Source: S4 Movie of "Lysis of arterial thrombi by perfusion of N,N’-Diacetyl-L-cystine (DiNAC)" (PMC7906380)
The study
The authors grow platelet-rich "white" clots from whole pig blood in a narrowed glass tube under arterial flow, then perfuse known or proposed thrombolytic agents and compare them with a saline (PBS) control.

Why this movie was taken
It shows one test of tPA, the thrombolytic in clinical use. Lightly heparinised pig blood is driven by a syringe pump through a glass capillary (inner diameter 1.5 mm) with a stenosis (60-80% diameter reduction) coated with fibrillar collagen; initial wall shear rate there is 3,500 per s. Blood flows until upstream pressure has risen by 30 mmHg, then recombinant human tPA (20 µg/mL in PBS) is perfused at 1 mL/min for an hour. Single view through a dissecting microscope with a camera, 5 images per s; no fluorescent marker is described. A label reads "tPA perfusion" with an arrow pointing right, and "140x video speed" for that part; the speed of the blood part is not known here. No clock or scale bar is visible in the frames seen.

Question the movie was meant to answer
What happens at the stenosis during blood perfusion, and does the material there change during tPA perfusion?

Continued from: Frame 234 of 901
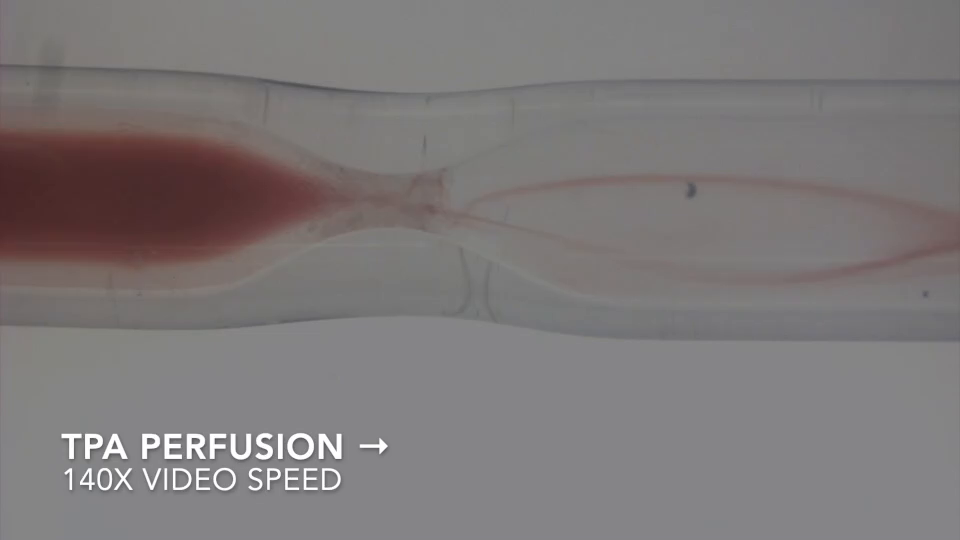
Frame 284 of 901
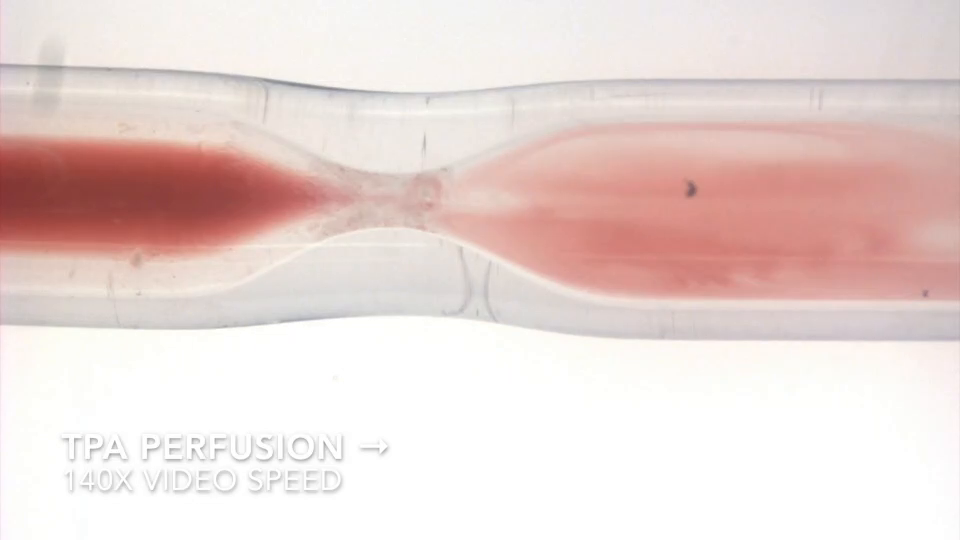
The perfusate is carrying red cells from the retained upstream blood through the thrombus, so the downstream segment has clouded again instead of clearing. The looping threads break down early into broader plumes, a curled, scalloped pattern comes and goes, and a streaky suspension then fluctuates in density. The upstream core narrows by about a fifth, from roughly 1.0 to 0.8 mm, over the same nearly four minutes (at 30 frames per second), making it a likely source, though downstream blood could also be stirred back into view. The flow is therefore less steady than I inferred from the threads; the jet probably shifts, and denser red cells may settle and recirculate in slower fluid.

This reddening should not be read as released clot, since the thrombus contains few red cells. Its grainy lining still occupies the throat, while the exit lip looks rounder and less red-stained, perhaps from minor rearrangement or washout. No clear loss of platelet mass is visible. tPA is probably reaching the thrombus, but fibrin cleavage cannot be seen here.

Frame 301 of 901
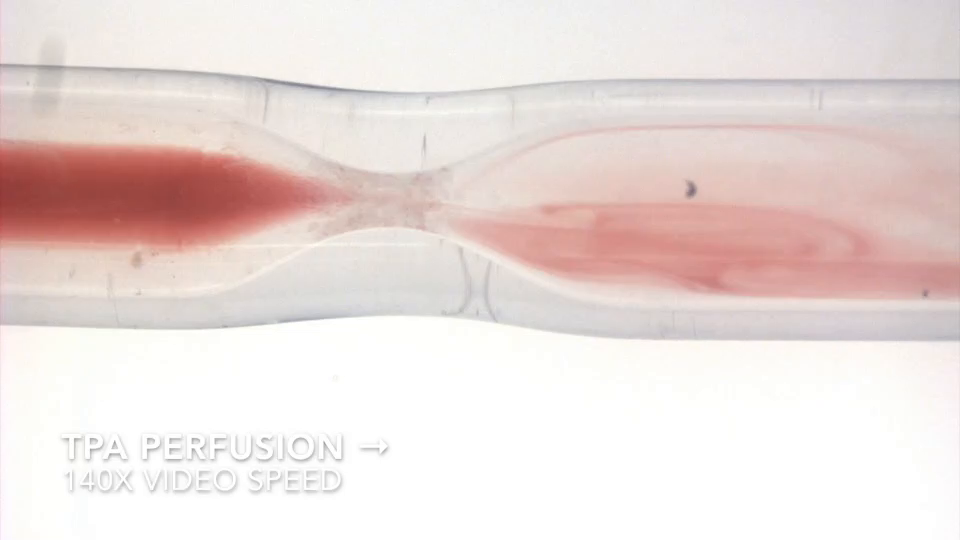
The thrombus still lines the throat, while the stream leaving it swings briefly to a lopsided form. For nearly all of this roughly 80-second interval (at 30 frames per second), a streaky red-cell suspension fills the downstream segment. Only at the very end, within about ten seconds, does half of it clear to leave a thin red-cell thread along one wall, while a looping plume persists on the other side. The loop suggests recirculation beside a jet. A small change in the irregular outlet through the platelet mass may have redirected the jet, but an altered red-cell supply from upstream or an unstable jet would look the same, and so late a snapshot cannot show whether it lasts. The retained upstream core narrows by about a tenth.

The rounded, red-stained lip at the exit fades, returns and fades again. It may be a loosely held flap or red cells pooled behind a bump, so I no longer read its earlier change as lasting rearrangement, nor its absence now as lysis. The main platelet mass shows no clear loss, and the brief darkening is a video edit.

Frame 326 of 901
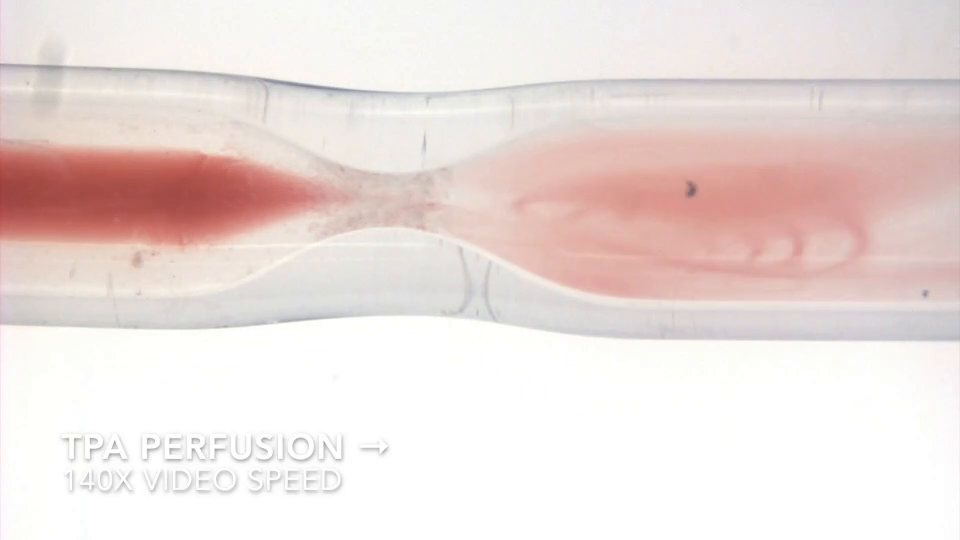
The thrombus holds its place while the red-cell stream leaving it flips between patterns. The downstream suspension spreads across most of the lumen, becomes lopsided again, then broadens once more, each within about 20 seconds (at 30 frames per second). It then stays broad for the last minute or so, with a curled, scalloped loop turning back at nearly the same distance downstream. Such a loop suits recirculation beside a jet, and its repeated arcs may record small pulses in flow or red-cell supply.

The lopsided outflow was therefore reversible, which weakens my suggestion that a change in the platelet outlet had redirected the jet. An unstable jet, a flexing flap of clot or uneven entrainment of upstream blood would each fit better than progressive loss of platelets.

The retained upstream core narrows only slightly. Grainy platelet material still lines the throat without clear loss, so about two more minutes of probable tPA exposure have produced no visible lysis.

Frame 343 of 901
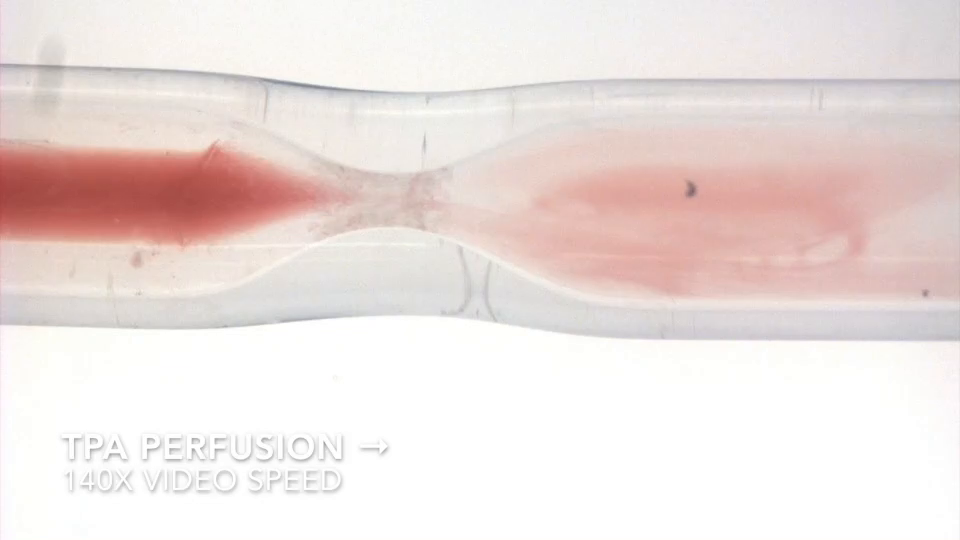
The thrombus stays attached through roughly another 80 seconds of probable tPA exposure (at 30 frames per second), with no visible lysis. Grainy, red-flecked platelet material still spans the throat and its exit, and small differences in tint there do not amount to growth or loss.

The stream leaving the clot carries somewhat fewer red cells. A clearer zone comes and goes just beyond the exit, and the suspension farther along gradually pales while its hooked end keeps turning back at about the same place. A recirculating pool being slowly diluted would explain this.

Upstream, a thin oblique spike appears early at the retained core's margin, near the shoulder, and then holds its position and shape. Loose settled red cells should be smeared by passing fluid, so it may be a strand of platelets or fibrin with trapped red cells. The core may therefore be partly gelled rather than merely settled, though one spike is weak evidence. The dimming midway is a video edit.

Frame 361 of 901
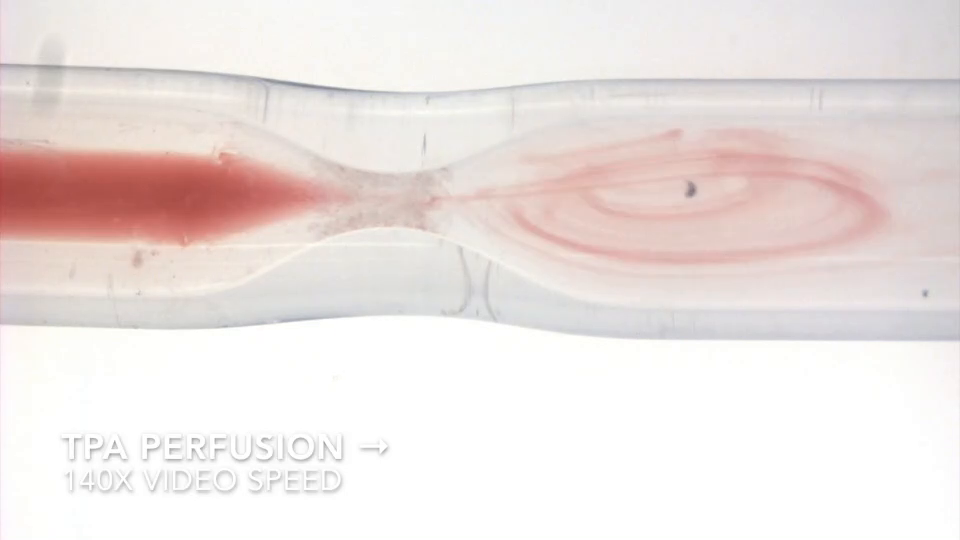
The thrombus still lines the throat without clear loss, while the fluid beyond it switches in and out of a closed recirculation. Over about 84 seconds (at 30 frames per second), the downstream suspension is hooked and then broad. It then clears to a thin looping thread, thickens again, contracts into an oval pool, clears to a single closed loop, fills with a dense cloud, and ends as nested oval loops. Successive states are often only about ten seconds apart. The thread probably follows a narrow jet past a recirculating eddy, and the number of red cells being carried through rises and falls rather than simply declining.

Upstream, the oblique spike on the retained core stays upright for roughly the first 20 seconds, then bends over within about ten seconds into a small pale hook with red flecks, which stays at the same place. Because the hook remains, the spike probably folded rather than dissolved or broke away, and it behaves like an anchored, red-cell-poor strand, perhaps of platelets or fibrin. Flow, or partial loss of fibrin to plasmin, could have bent it; one strand cannot tell these apart. It is weak evidence either way on whether the core is gelled, and the core itself narrows only slightly.

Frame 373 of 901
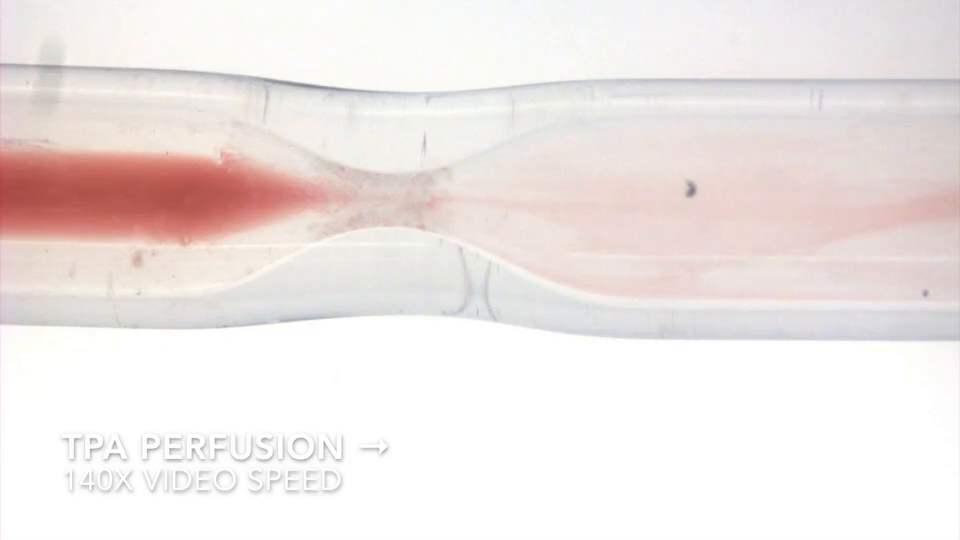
The thrombus stays attached while the stream leaving it keeps switching between two states, over roughly 55 seconds (at 30 frames per second). The closed, nested eddy persists at first, gives way to a broad red-cell suspension, re-forms with fewer red cells, then breaks into a suspension again. That finally thins to a pale haze with a faint thread still leaving the throat. At 1 mL/min, fluid should cross this field in about a second, so single frames, nearly five seconds apart, probably catch different flow states rather than one slow motion. Pump pulses or uneven shedding of red cells from the retained upstream core could trigger the switches.

Grainy platelet material still spans the throat, and the upstream core and its small pale hook keep their shape. Probable tPA exposure has still produced no visible lysis, and the late paling reflects fewer suspended red cells downstream, not lost platelets.

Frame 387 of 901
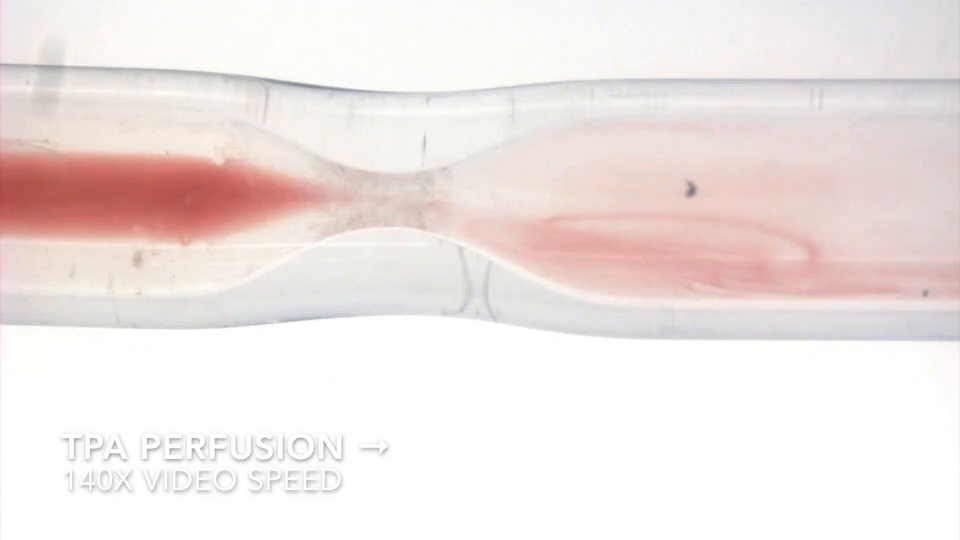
The thrombus keeps its grip on the throat, with no visible lysis over roughly another 65 seconds of probable tPA exposure (at 30 frames per second). Its grainy platelet lining, the retained upstream blood core and the flecks stuck to the upstream wall all keep their places and shapes.

Only the fluid beyond the clot changes. The pale haze refills with red cells within about 10 seconds. A short, clear tongue then enters that suspension from the throat's exit and holds for some 30 seconds, before the red cells gather against one side wall in a looping eddy. The clear tongue probably marks perfusate emerging nearly free of red cells beside fluid that carries them, so the remaining lumen seems to pass separate streams with little mixing. The loop's return to one side supports reversible switching of the outflow, as noted before, rather than erosion of the platelet mass. Fibrin could still be lost inside the clot without showing here.

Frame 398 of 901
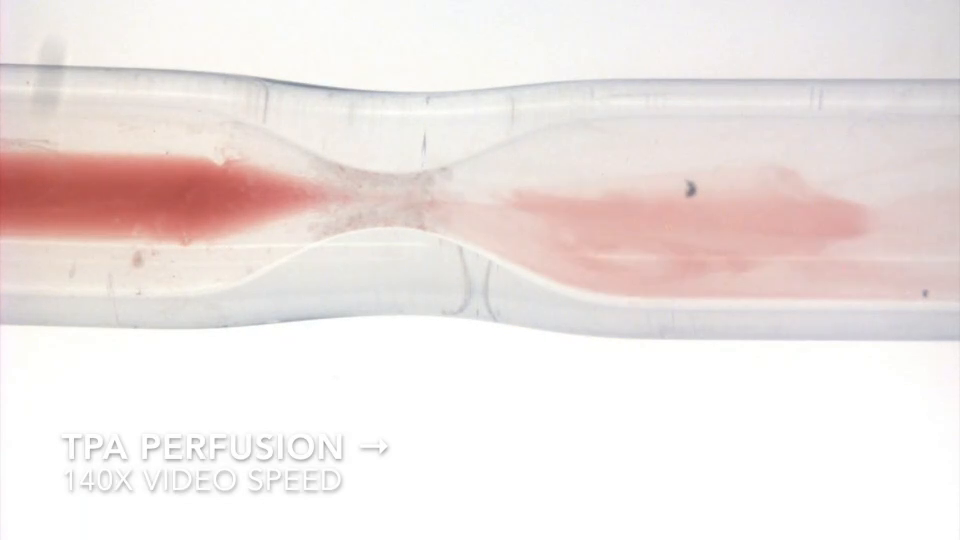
The thrombus holds its place, with no visible lysis over roughly another 50 seconds of probable tPA exposure (at 30 frames per second). Grainy platelet material still spans the throat, and the retained upstream blood core keeps its width and tapered tip.

Downstream, red cells fill in the one-sided loop. It first breaks into shorter hooks, then becomes a broad, smoother suspension with a lobed, blunt end, while the fluid by the opposite wall stays paler. That end creeps downstream and then stays at nearly the same distance for about the last 25 seconds. Fluid moving freely at 1 mL/min would carry it away within a second or so, so the red cells are probably held in a slow recirculating pool, fed from the throat and bounded by faster perfusate. Settling may help keep them there. This is redistribution of leftover red cells, and it says nothing about whether plasmin is cutting fibrin within the clot.

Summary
Collagen in the high-shear throat captures platelets from flowing blood, and each attached layer can recruit more. Elsewhere, this is known to work through von Willebrand factor, GPIb and αIIbβ3. Times assume 30 frames per second and 140x throughout, which gives the tPA phase about 56 minutes, close to the stated hour. The throat's margins brightened slowly from the first minutes while the wide segments did not, mottled platelet aggregates probably appeared by about 9 minutes (frame 114), and a mural thrombus was visible by about 12 minutes (frame 150). Two red-cell-free plugs crossed the throat near frames 119–121 and 151; whether they were bubbles or platelet masses is unsettled. The wall layer thickened in a step after each, and grew inward more gradually in between. The tPA label was present by about 15 minutes (frame 188), but a third, lodged plug and retained blood delayed washout. From about frame 213, PBS diluted the blood, exposing the grainy platelet lining. Through frame 398, about 16 minutes after the switch, the lining stayed attached while leftover red cells drained from an upstream core and recirculated downstream. The same held to the end (frame 901).

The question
During blood perfusion, a red-cell-poor, probably platelet-rich thrombus grows on the stenosis walls without fully closing the lumen (frames 114–175; frame 123 shows the roughened blood edge). During tPA perfusion, red cells wash out and the outflow pattern changes repeatedly, but the platelet material shows no clear loss: after an early loss of red staining and a change in the exit lip, its grain keeps the same pattern from frame 397 to the end (compare frames 227, 326, 398 and 895). The study's PBS movie also keeps its thrombus, a shrinking upstream core and downstream eddies, so none of these needs tPA. In the DiNAC movie, the thrombus visibly breaks up and its grain is lost, so loss on that scale would have been seen here. Small losses and internal fibrin cleavage are not excluded. A clot with little fibrin, or too little plasminogen in PBS, could explain this, but neither was measured. Elsewhere, platelet-rich parts of stroke clots resist tPA, and clots can persist despite effective fibrinolysis (PMC9298929). This is one run per agent.

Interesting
1. The blood column in the throat narrowed abruptly with each plug, from about 0.44 to 0.41 mm (frames 117–123) and 0.41 to 0.38 mm (frames 149–157), with its outer edge steady in between. A lodged platelet mass may have left material behind, or a bubble may have pressed aggregates to the wall. A briefer clear segment in the PBS movie left no such step. Confidence is high for the steps and low for the cause. Record pressure and labelled platelets at high frame rate, and inject bubbles deliberately.

2. The retained upstream red-cell core narrowed from about 1.0 mm to 0.5 mm by frame 398 and 0.3 mm at the end, and a spike on its margin stood for over a minute, then folded into a pale hook that stayed (frames 329–397). The core may be settled red cells, since it shrinks in much the same way under PBS; the strand may hold platelets or fibrin. Confidence is moderate for settling and low for the strand. View from the side, rotate the tube, label fibrin, and compare tPA with PBS.

3. Red cells lingered in changing eddies beyond the thrombus (frames 326–398). Similar pools might retain platelet agonists, plasmin or clot fragments. Confidence is moderate for recirculation and low for its effect on the clot. Track beads at high frame rate with pressure recording, and sample the outflow for D-dimer and platelets.

